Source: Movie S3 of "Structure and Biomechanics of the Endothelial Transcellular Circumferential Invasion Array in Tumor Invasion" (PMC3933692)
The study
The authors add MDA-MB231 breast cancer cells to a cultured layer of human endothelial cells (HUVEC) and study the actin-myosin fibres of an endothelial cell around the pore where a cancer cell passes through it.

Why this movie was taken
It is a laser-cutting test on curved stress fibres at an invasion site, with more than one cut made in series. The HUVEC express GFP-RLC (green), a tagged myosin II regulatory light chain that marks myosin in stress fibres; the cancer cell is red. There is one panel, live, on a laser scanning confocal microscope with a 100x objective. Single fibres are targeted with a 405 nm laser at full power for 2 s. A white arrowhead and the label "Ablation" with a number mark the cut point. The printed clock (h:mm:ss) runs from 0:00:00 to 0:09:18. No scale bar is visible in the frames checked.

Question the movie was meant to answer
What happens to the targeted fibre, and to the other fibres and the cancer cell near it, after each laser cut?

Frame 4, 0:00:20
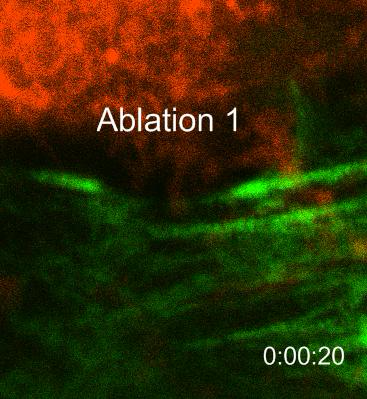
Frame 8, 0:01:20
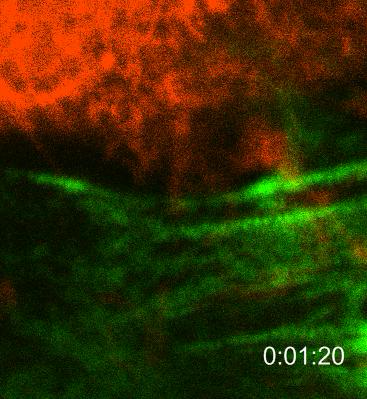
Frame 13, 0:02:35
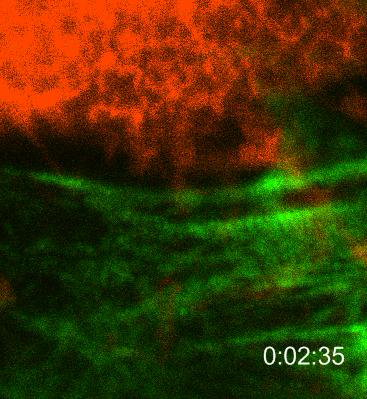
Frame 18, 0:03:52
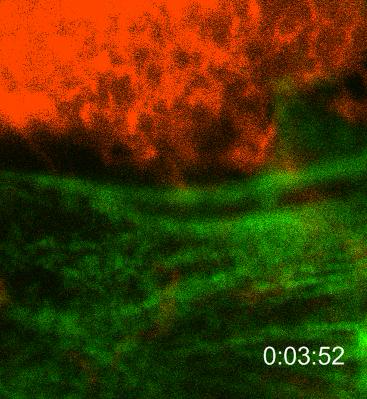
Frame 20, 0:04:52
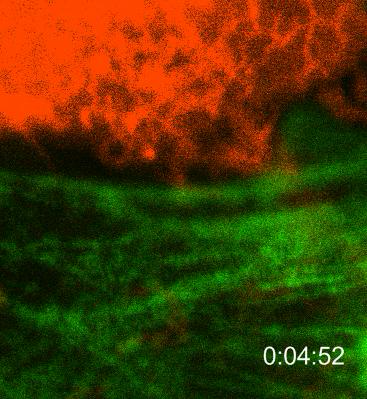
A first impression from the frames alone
The endothelial rim is spanned again by a myosin-rich, load-bearing cable within five minutes of losing its first fibre. Seen: after the first cut the margin between the stumps has little GFP-RLC. A band then grows along it while the edge moves partly back toward the cancer cell, although the stumps do not rejoin. At 0:04:52 a continuous cable spans the site, and the second cut makes it spring apart, so it carried tension. Rims of toxin-induced endothelial tunnels are held by actin cables that can be cut more than once (cited in the notes), so rebuilding is plausible. Inference: new myosin assembles on the sagging margin instead of the old fibre being rejoined, perhaps triggered by local stretch or curvature. The refocus at 0:04:52 leaves a neighbouring or differently placed bundle possible, but that explains the earlier return of the edge less well.

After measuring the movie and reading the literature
Cut pore rim regains myosin; rebuilding not proven
In all three laser cuts made at the edge of a cancer-cell pore, myosin signal came back along the cut edge, and in two of the three the edge moved back, but recovery of a bleached surviving strand has not been separated from the building of a new load-bearing cable.

The decisive tests cannot be run on this file: there is no actin channel, z-stack, bleach-only pulse or label separating old from new myosin. What can be counted is three laser cuts at pore rims in two cells. Myosin signal returns on the rim after all three; the rim returns clearly after two.

In Movie S3 the outermost bundle beside the cancer cell is cut twice. After the first cut the rim sags about 20 pixels, roughly 1 um, and regains about a third of this by 2:20 and 60% by 4:52. Landmarks mostly move the other way, so it is not drift. A band on the rim brightens from 33 to 77 before focus slips, and to 101 by 4:52. The stumps do not rejoin. The visible neighbouring fibre moves only 1-4 pixels and remains separate, which fits poorly with the paper's account of an adjacent fibre shifting, unless an unresolved strand is meant.

Whether the band is newly built is open. A faint continuous rim is already present at 20 s. Brightening before the defocus is concentrated where the laser dimmed the neighbouring fibre, with a half-time near the paper's myosin photobleaching recovery. That favours a bleached, surviving strand. But the same test is mixed for cut 2 and fails in Movie S4, where the final rim is slightly brighter than the original cable, and the bleached neighbouring fibre in S3 grows no more than its unbleached part. I therefore hold the surviving-strand reading at about 45%, for the first cut only; recruitment and movement of an existing strand remain live.

The bright cable at 4:52 is not evidence of growth. Frames 20 and 21 share a clock but are different acquisitions, with different focus and higher gain, so the true interval is unknown. The second cut displaces the rim at once, so something there carried tension, in one recut; wider bleaching prevents comparing the recoils. Afterwards brightness recovers, but the rim shows only a small, partly reversed return by 9:18.

In S4 the edge returns fully by 9-12 min, with deeper material rising. S5, a resting cell, shows no return, but its fibre is not a pore rim and the image fades.

The paper plots the restoration in Fig 5A and D. The nearest opened paper, PMC5490010, reports new F-actin at a cut toxin-tunnel rim and widening on recutting. What remains new is myosin return with inward movement at a cancer-cell pore, mechanism unresolved.

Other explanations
1. New or recruited myosin cable assembled on the sagging rim (first reader), about 25%. FOR: separate from stumps and second fibre; begins before the refocus; bleach match fails in cut 2 and S4; S4 ends with a bright rim; de novo F-actin is known at cut toxin-tunnel rims. AGAINST: faint strand at 20 s; in cut 1 growth is local to the bleached stretch; no actin channel.
2. An existing neighbouring strand moves into place (authors), about 20%: the visible second fibre is unlikely in S3 cut 1 (moves 1-4 px, stays separate), but an unresolved strand of the same bundle would fit and overlaps the best explanation. FOR: Fig 5D kymograph; in S4 deeper material does rise to the edge.
3. Focus change showing another bundle, about 10% for the whole effect. FOR: defocus after frame 12 and a new acquisition at frame 21. AGAINST: about a third of edge return and over half of the final band intensity come by frame 12. It may explain much of the bright frame-21 cable.
4. Cut 2 only bleaches: under 10%. AGAINST: the rim is displaced at once. FOR: broad bleaching halo.

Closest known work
Nearest, PMC5490010 (opened): cutting the rim of an endothelial transcellular tunnel widens it, F-actin accumulates de novo in the widened zone (10.1 s, n=14), the rim stabilises by cable reorganisation and a second ablation widens it again. Same: endothelial rim, rebuilt actin, recut. Differs: toxin tunnel, LifeAct, faster, stabilises without a reported inward return. Left as new: GFP-RLC on a cancer-cell pore rim with inward return in 2 of 3 cuts, mechanism open.
PMC3933692 (source, opened): same event, read as neighbour shifting.
PMC7877910 (opened at keyword passages): stress fibres from cortex without a precursor bundle; no cut rim.
PMC4737874 (abstract only): contractile F-actin pores around leukocytes; abstract reports no cut.
PMC11118565, PMC3749209 (abstracts only): zyxin/paxillin at damaged or strained fibres, not a rim.

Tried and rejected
Comparing the two recoils: bleach depth, gain and timing differ. Frame-21 brightness as recovery: acquisition changed. Global drift as cause of edge return: rejected, landmarks mostly move the other way (sign test included). A general rule that rim growth follows bleaching: tested in all three rim cuts; clear in S3 cut 1, mixed in cut 2, not supported in S4, so my earlier 65% was lowered to 45%. Threshold edge finders fail at weak rims in some columns and frames; only consistent runs used. One literature search gave mostly off-topic hits.

